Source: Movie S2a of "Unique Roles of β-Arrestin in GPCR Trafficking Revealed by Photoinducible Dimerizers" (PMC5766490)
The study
The authors use a light-sensitive protein pair, cryptochrome (CRY) and its partner CIB, which bind each other in blue light, to control contact between β-arrestin 2 and the β2-adrenergic receptor (ADRB2) in living HEK293 cells, and study receptor trafficking.

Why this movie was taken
It belongs to the test of what happens when the blue light is stopped. The cells (HEK293opt) stably express ADRB2 fused to CIB, and β-arrestin 2 fused to CRY and mCherry (ArrestinCRY). Only ArrestinCRY is shown here, coloured green; the receptor is in a companion movie. Single-panel confocal time-lapse, one image per minute, with a printed clock running from 0 to 60 min. Activation is by a 440-nm laser. In the matching figure the light is on for 30 min and then off; the schedule is not stated for this file, so 30 min of light followed by 30 min of dark is likely but not certain. Scale bar 20 µm.

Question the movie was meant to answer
Where in the cells is ArrestinCRY during blue light and after it is turned off, and does its distribution change over time?

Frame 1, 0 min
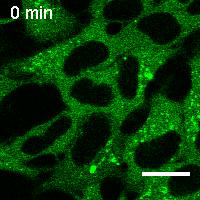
These HEK293 cells carry a two-part switch: the β2-adrenergic receptor fused to CIB, and β-arrestin 2 fused to CRY and mCherry, the only part visible here. Normally, agonist activates the receptor, GRK kinases phosphorylate it, and arrestin then leaves the cytosol to bind it, blocking G-protein coupling and linking it to clathrin and AP2 for endocytosis. Blue light should force the same contact without agonist, so the experiment asks whether arrestin binding alone moves the receptor, and whether arrestin lets go in the dark. In other work, CRY2–CIB pairs separate with a half-life of about 6 min in darkness [PMC10656424].

At 0 min ArrestinCRY is mainly a free cytosolic pool. It fills the cytoplasm diffusely and is nearly absent from the oval nuclei, as expected of β-arrestin 2, which carries a nuclear export signal. The companion receptor movie shows the same field with ADRB2 already lining the cell borders, yet arrestin is no brighter there than in the cytosol (about 0.8 of it), so the receptor is in place and bulk recruitment has not begun.

The pool is not perfectly uniform: some cells already hold bright puncta, several beside nuclei. Hardly any of the bright ones coincide with receptor in the companion movie, so arrestin already on receptor-bearing endosomes is unlikely; aggregates of overexpressed fusion or mCherry in lysosomes fit better. They are the baseline for judging any light-induced puncta.

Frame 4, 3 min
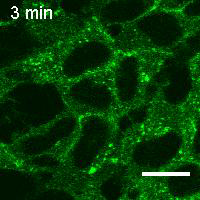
ArrestinCRY is leaving the free cytosolic pool and collecting at the plasma membrane, the response expected if blue light has made CRY bind CIB on the receptor. Some cell borders stand out within the first minute, and by 3 min arrestin traces many contacts between neighbours, while the cytoplasm beside them has become dimmer and grainier. Where the companion movie shows receptor at the borders, arrestin rises from about 0.8 of the cytosolic level to 1.2 at 1 min and 1.7 at 3 min. In other cells CRY2 reaches membrane-anchored CIB within seconds of illumination [PMC10656424], so the build-up over minutes here probably reflects how fast this light dose activates CRY rather than diffusion. Recruitment is partial: a cytosolic haze remains and borders differ in strength.

Fine puncta also become clearer in the cytoplasm. Only about a third coincide with receptor in the companion movie, and very few of the brightest do, so most are not yet endocytic carriers; they better fit CRY clusters, since CRY2 self-associates in blue light, or structures present at baseline. The large juxtanuclear spots mostly persist from baseline, so they are not products of this activation. Nuclei and empty areas brighten together after 0 min, suggesting a background or display shift rather than nuclear entry, so the border-to-cytoplasm contrast is the safer measure.

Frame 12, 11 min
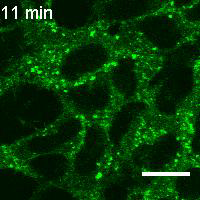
ArrestinCRY now sits increasingly in discrete, brighter puncta as well as on the plasma membrane, probably because some of the receptor it is bound to is being endocytosed. The emptying of the cytosol is already over: the haze falls until about 5 min and then holds level, so the change since then is brightening on membranes and puncta, not further loss from the free pool. The contact beneath the oval nucleus sharpens into a nearly continuous line by about 6 min and becomes beaded by 10–11 min without getting weaker, so arrestin is gathering into patches along it rather than leaving it. In the cytoplasm puncta stand out more clearly from about 8 min, many beside nuclei, with little change in their number.

The companion movie supports endocytosis: receptor puncta inside the cells increase over these minutes, and by 11 min nearly half of the intracellular arrestin puncta coincide with receptor, against a third at 3 min. With agonist alone, ADRB2 typically binds arrestin only briefly and sheds it near the membrane; arrestin staying on receptor-bearing puncta suggests that the CRY–CIB link holds the pair together. The other half carry little receptor and may be CRY clusters. At the resolution of this movie apparent size cannot separate one enlarged endosome from several crowded vesicles. The largest baseline spot persists and remains uninformative.

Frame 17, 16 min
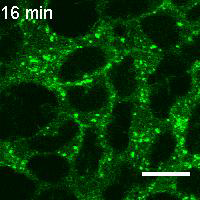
ArrestinCRY keeps brightening on intracellular puncta, more gradually than in the first minutes, while the membrane pool remains and the cytosolic haze stays level. In the cell with a dense group of fine grains above its nucleus at 11 min, spots look coarser by 12–13 min and are still grouped beside the nucleus at 16 min. The companion movie shows receptor entering this group: about 40% of its spots coincide with receptor around 11 min and about 70% around 16 min, so these are increasingly arrestin–receptor endosomes. A neighbour holds a dense juxtanuclear patch whose outline changes every minute, but only about a third or fewer of its spots carry receptor, so it is better explained by CRY clusters or baseline aggregates than by endosomes meeting and fusing. One image per minute cannot separate fusion from crowding, and cell movement adds to the rearrangement.

The contact beneath the oval nucleus is still coated, as a line with bright segments, and slightly brighter than at 11 min. The receptor line under it is unbroken in the companion movie, so internalization has not emptied the surface of either partner.

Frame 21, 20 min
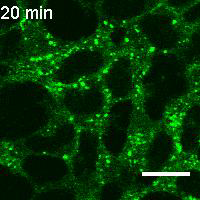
ArrestinCRY has settled into a steady split between free and captured pools, while the structures carrying it keep moving and slowly brightening. The cytosolic haze is the same as at about 6 min, so capture is incomplete, perhaps because receptor-CIB sites or activated CRY are limiting; in other cells, leftover cytosolic CRY after illumination was put down to saturated CIB at the membrane [PMC10656424]. Bright spots remain common at 20 min, and about 60% of intracellular puncta, including three-quarters of the brightest, now coincide with receptor in the companion movie. The neighbour's dense juxtanuclear patch persists as its outline keeps changing. Spots beside the oval nucleus regroup from minute to minute, and by 20 min many lie in a row in the thin cytoplasm along its upper edge. Motor-driven transport could do this, but so could movement of the cell.

The contact beneath the oval nucleus becomes somewhat more clumped from 17 min, and another, beside the cell below, sharpens at 18 min and is beaded by 19 min. Receptor under the first becomes patchier too while staying continuous, which fits arrestin and receptor gathering together at sites along the membrane. Nothing here indicates bulk release of arrestin, consistent with blue light still being on.

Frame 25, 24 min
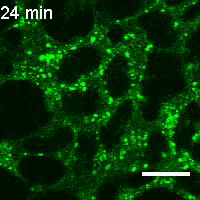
ArrestinCRY is still being gathered into brighter intracellular spots, although the cytosolic haze has not changed: bright puncta are more numerous than at 20 min, so individual carriers keep loading or crowding together. Beside the oval nucleus, the row of spots along its upper edge gives way from 21 min to larger spots at one end, which pack into a tight cluster by 23–24 min. Persisting on one side of the nucleus, this could reflect dynein drawing carriers toward the centrosome, though no marker shows where that lies. Only about half of the spots around this nucleus coincide with receptor in the companion movie, so the cluster is a mixture of receptor-bearing endosomes and arrestin assemblies without receptor.

In the cell next to the dense juxtanuclear patch, spots stand out as a group of separate round bodies by 23–24 min. About three-quarters of these carry receptor, so they are mostly endosomes; their number has hardly changed since 20 min, so fusion is not needed to explain them, and a focus shift could contribute.

The smooth cytosolic haze persists, and thin beaded contacts remain elsewhere, so free and membrane-associated arrestin both remain, with no sign of bulk release.

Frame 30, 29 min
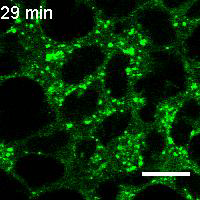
ArrestinCRY remains captured on membrane and puncta through 29 min, with no return to a smooth cytosolic pool, so the CRY–CIB link is probably still holding. The cytosolic haze at 28 min is as it was at about 6 min, bright puncta are still no fewer than at 24 min, and about four in five of the brightest intracellular puncta coincide with receptor in the companion movie: arrestin and receptor are now largely together on endosomes. The cluster beside the oval nucleus stretches out and separates into distinct spots at 25–26 min, then packs together again by 28–29 min. Its spots can separate again, which fits carriers crowding and tethering better than irreversible fusion, though movement through the focal plane could contribute. Beside the neighbouring upright nucleus, spots gather into a larger clump at its upper corner by 28–29 min, and the row along the contact beneath the oval nucleus remains beaded.

At 29 min nuclei and empty areas darken together, reversing the rise seen after 0 min, while haze and borders keep their level relative to each other. This is a shift in display black level, not arrestin loss, and it does not date the end of the light.

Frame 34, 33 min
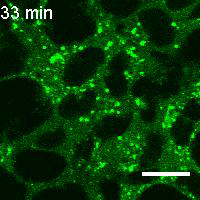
ArrestinCRY is beginning to return from membranes and puncta to the cytosol, as expected if blue light has ended and CRY is letting go of CIB. From 31 min the haze between spots strengthens, by about a fifth at 33 min, while the nuclei stay equally dark, so this looks like cytosolic refilling rather than a background rise. Borders lose arrestin over the same minutes, from about 2.2 to 1.6 times the cytosolic level. Fine grains fade first: the cell densely filled with them at 30 min holds mostly haze and scattered spots by 33 min, and the beaded contact beneath the oval nucleus weakens.

Release is partial. Field-wide, the bright puncta are about as numerous as at 30 min; the cluster beside the oval nucleus shrinks but persists, as does the neighbour's juxtanuclear patch. Dense receptor-CIB or CRY clusters may recapture arrestin. Bleaching alone would not raise the haze; a focus shift could contribute, but not the opposite changes in border and cytosol across the field.

The companion movie shows no drop in receptor puncta over these minutes, so it is arrestin that has started to leave, not the receptor.

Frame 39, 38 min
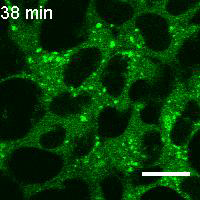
ArrestinCRY keeps refilling the cytosol, now across nearly the whole field, so the release that began just after 30 min is continuing rather than flickering. The haze strengthens over several minutes while nuclei stay dark, so their outlines sharpen against it. Half of the refill is done by about 34 min and most by 38 min, close to the CRY2–CIB1 half-life of about 6 min and return to the cytoplasm within 10 min seen in other cells [PMC10656424]: each CRY lets go independently, and freed arrestin spreads quickly.

Puncta now lose arrestin too: bright ones fall to about half their number between 33 and 36 min, and the row of spots below the lobed nucleus largely disappears by 36 min, leaving one bright spot nearby. The contact beneath the oval nucleus still shows a beaded row at 36–38 min, but it has weakened steadily since 30 min. The cluster beside the oval nucleus spreads into a row of spots, while the neighbour's juxtanuclear patch is still as bright as at 33 min. Receptor puncta remain about as numerous in the companion movie, so fading here shows arrestin leaving, not endosomes disappearing.

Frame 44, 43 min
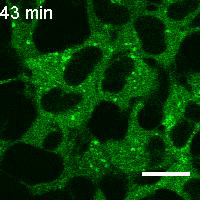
ArrestinCRY release is now reaching the larger puncta as well as the fine ones, bringing the cells close to their starting state of diffuse cytosol and dark nuclei; the cytosolic level has nearly stopped rising. Bright spots in the cell above the upright nucleus are still distinct at 40 min but mostly weak by 43 min. Receptor still coincides with several of these weakened spots in the companion movie, so arrestin is leaving endosomes that keep their receptor. The row beside the oval nucleus shrinks to a small clump, while the beaded contact beneath it gives way to smooth haze from 40 min.

Recovery is incomplete. The clump at the upright nucleus's upper corner breaks into smaller spots without clearing, another cell keeps a bright juxtanuclear patch, and fine grains remain. The spot below the lobed nucleus, which does carry receptor, dims but persists, so lag on receptor-rich sites could reflect recapture of arrestin while some lit CRY remains; the patch, where receptor is sparser, more likely holds slow-releasing CRY clusters or baseline-like aggregates. Spots drifting out of focus could explain individual losses, but not as easily the field-wide smoothing.

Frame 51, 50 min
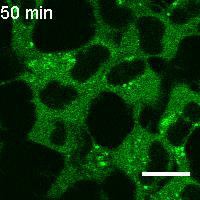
ArrestinCRY is now mostly a free cytosolic pool again, with a few slow-clearing clusters left. The cytosolic level has barely risen since 43 min, so most release is over; the haze is smoother, most clearly beside the upright nucleus, where fine grains give way to nearly even cytoplasm, and nuclei still exclude the protein. The spot below the lobed nucleus, which persisted at 43 min, is gone by 46 min, though loss of focus could contribute. Receptor puncta remain in the cells in the companion movie, so arrestin has left while much receptor is still inside.

The remaining clusters still move: spots beside the upright nucleus line its lower edge from 46 min as that nucleus turns toward horizontal, suggesting that they shift with the nucleus or travel on nearby microtubules. In a lower cell, one compact bright spot stands out from 46 min among scattered puncta. It carries no detectable receptor, so it is not an arrestin–receptor endosome. The juxtanuclear patch and the clump beside the oval nucleus also persist. Only about a third of the brightest remnants coincide with receptor, against four in five at 30 min, so receptor recapture cannot explain most of them; CRY clusters, aggregates or lysosomal mCherry are likelier.

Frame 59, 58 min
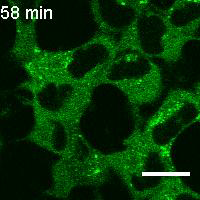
ArrestinCRY release is essentially complete: the cytosolic level has not risen since 50 min, and what remains is a slow tail in which a few clusters thin out while most hold on. In the cell with spots along the lower edge of its turned nucleus, those spots thin out by 55–58 min into nearly even cytoplasm. In the lower cell, the compact spot dims around 55–56 min but is bright again at 57–58 min, so it is moving through focus rather than emptying; it and its main companion show no receptor.

Other clusters rearrange. In the cell beside the dark gap, the dense juxtanuclear patch draws out from about 53 min into a band along its nucleus, as two nuclear profiles separated by a thin bridge of cytoplasm become one long outline by 58 min. A second group below packs together by 55–57 min and then loosens. These clusters are probably pulled along by the cell's own shape change or microtubule motors. Cell edges and nuclear outlines keep shifting, which suggests living cells. Persistence nearly half an hour after release began fits secondary stabilization of large assemblies: in other cells large CRY2 clusters lasted at least an hour in the dark while small ones dispersed within 10 min [PMC5601944]. Aggregates or lysosomal mCherry, as at baseline, remain possible.

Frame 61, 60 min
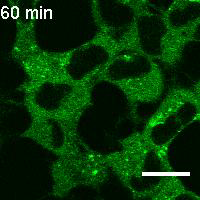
ArrestinCRY has settled back into a mainly free cytosolic pool, with no further field-wide release over these two minutes. The cytoplasm stays smooth around dark nuclei, most cell borders carry no continuous coat, and the remaining clusters change shape more than they empty. The group beside the horizontal nucleus tightens into one small clump, while the patch beside the dark gap stays bright. In the lower cell, the compact spot is round and bright at 60 min, with separate companions nearby. The notch in the lobed nucleus also smooths out, through a change in nuclear shape or tilt.

Overall, arrestin's redistribution to membrane and puncta is largely reversible, as expected if CRY lets go of CIB in the dark. Similar puncta existed at baseline, and the compact remnants in the lower cell have no receptor in the companion movie, so the remnants need not be retained arrestin–receptor complexes. The receptor itself is slower to recover: it still lines the borders, but more receptor puncta remain inside cells at 60 min than at the start, though fewer are bright than around 30 min. Arrestin has therefore let go well before internalized receptor has cleared.

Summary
In these HEK293 cells, blue light makes CRY on β-arrestin 2 bind CIB on ADRB2, so arrestin meets the receptor without agonist. At 0 min ArrestinCRY is mostly a free cytosolic pool, excluded from nuclei, with a few pre-existing bright puncta that carry little receptor. Within 1–3 min it lines many cell contacts while the cytosol dims, and this loss from the cytosol is complete by about 5 min; the remaining haze then stays level until 30 min, so capture is incomplete. From about 8 min intracellular puncta brighten, with little change in number until about 24 min. The companion receptor movie of the same field shows receptor joining them: about a third of puncta at 3 min, nearly half at 11 min and about two-thirds at 30 min, including four in five of the brightest. Most bright puncta late in the light phase are therefore arrestin–receptor carriers, probably endosomes, beside others without receptor. From 31 min the cytosol refills, half of it by about 34 min and most by 38 min, as expected if the light has stopped and CRY is releasing CIB. Fine puncta fade first and larger ones between about 34 and 46 min. At 60 min the pool is mostly cytosolic again, with a few dense clusters left.

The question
ArrestinCRY's distribution clearly changes. During the presumed light phase it moves from cytosol (0 min) to cell borders (1–3 min), then increasingly to intracellular puncta (16 and 29 min), without fully leaving the border or cytosol. Relative to cytosol, border arrestin rises from about 0.8 to 2.3 by 24–28 min. In the presumed dark phase it returns to diffuse cytosol, with border arrestin down to 1.2 by 43 min and only small remnants at 60 min. The light schedule is inferred: release from 31 min supports a switch-off near 30 min without proving it. In the companion 30-min activation movie arrestin stays diffuse through 5 min of imaging before light and leaves the cytosol in the first minutes after it, so imaging alone does not drive recruitment. Receptor puncta persist in the dark after arrestin has left, so arrestin release comes well before receptor recovery.

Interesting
1. The arrestin clusters that last longest are mostly not the receptor-rich ones. At 50 min only about a third of the brightest remnants coincide with receptor, and one compact, persistent spot has none. This argues against receptor-CIB recapture as the main reason for their slow clearing and favours CRY self-clusters or aggregates; in other cells large CRY2 clusters lasted at least an hour in the dark while small ones dispersed within 10 min [PMC5601944]. Confidence in the pattern is good, in the cause moderate. CRY–arrestin in cells lacking CIB, or a CRY2 variant that clusters poorly, would test it.

2. Spots gather beside nuclei, separate and gather again (23–29 min). Only about half of those beside the oval nucleus carry receptor. This could be dynein-driven crowding without fusion. Confidence is moderate for the regrouping and low for the mechanism. Faster three-dimensional imaging with Rab5 and centrosome markers, with and without dynein inhibition, would help.

3. A dark gap in the middle of the field enlarges from about 80 µm² at 32 min to 450 µm² at 60 min as neighbouring cells change shape. Receptor outlines its edge and is almost absent inside for most of this time, so it is probably space between cells, though an unlabelled cell or a change of focal plane is possible. Retraction through normal motility, phototoxicity or signalling could open it. Confidence in the cause is low. A membrane dye with z-stacks, plus unlit and CRY-only controls, would distinguish these.

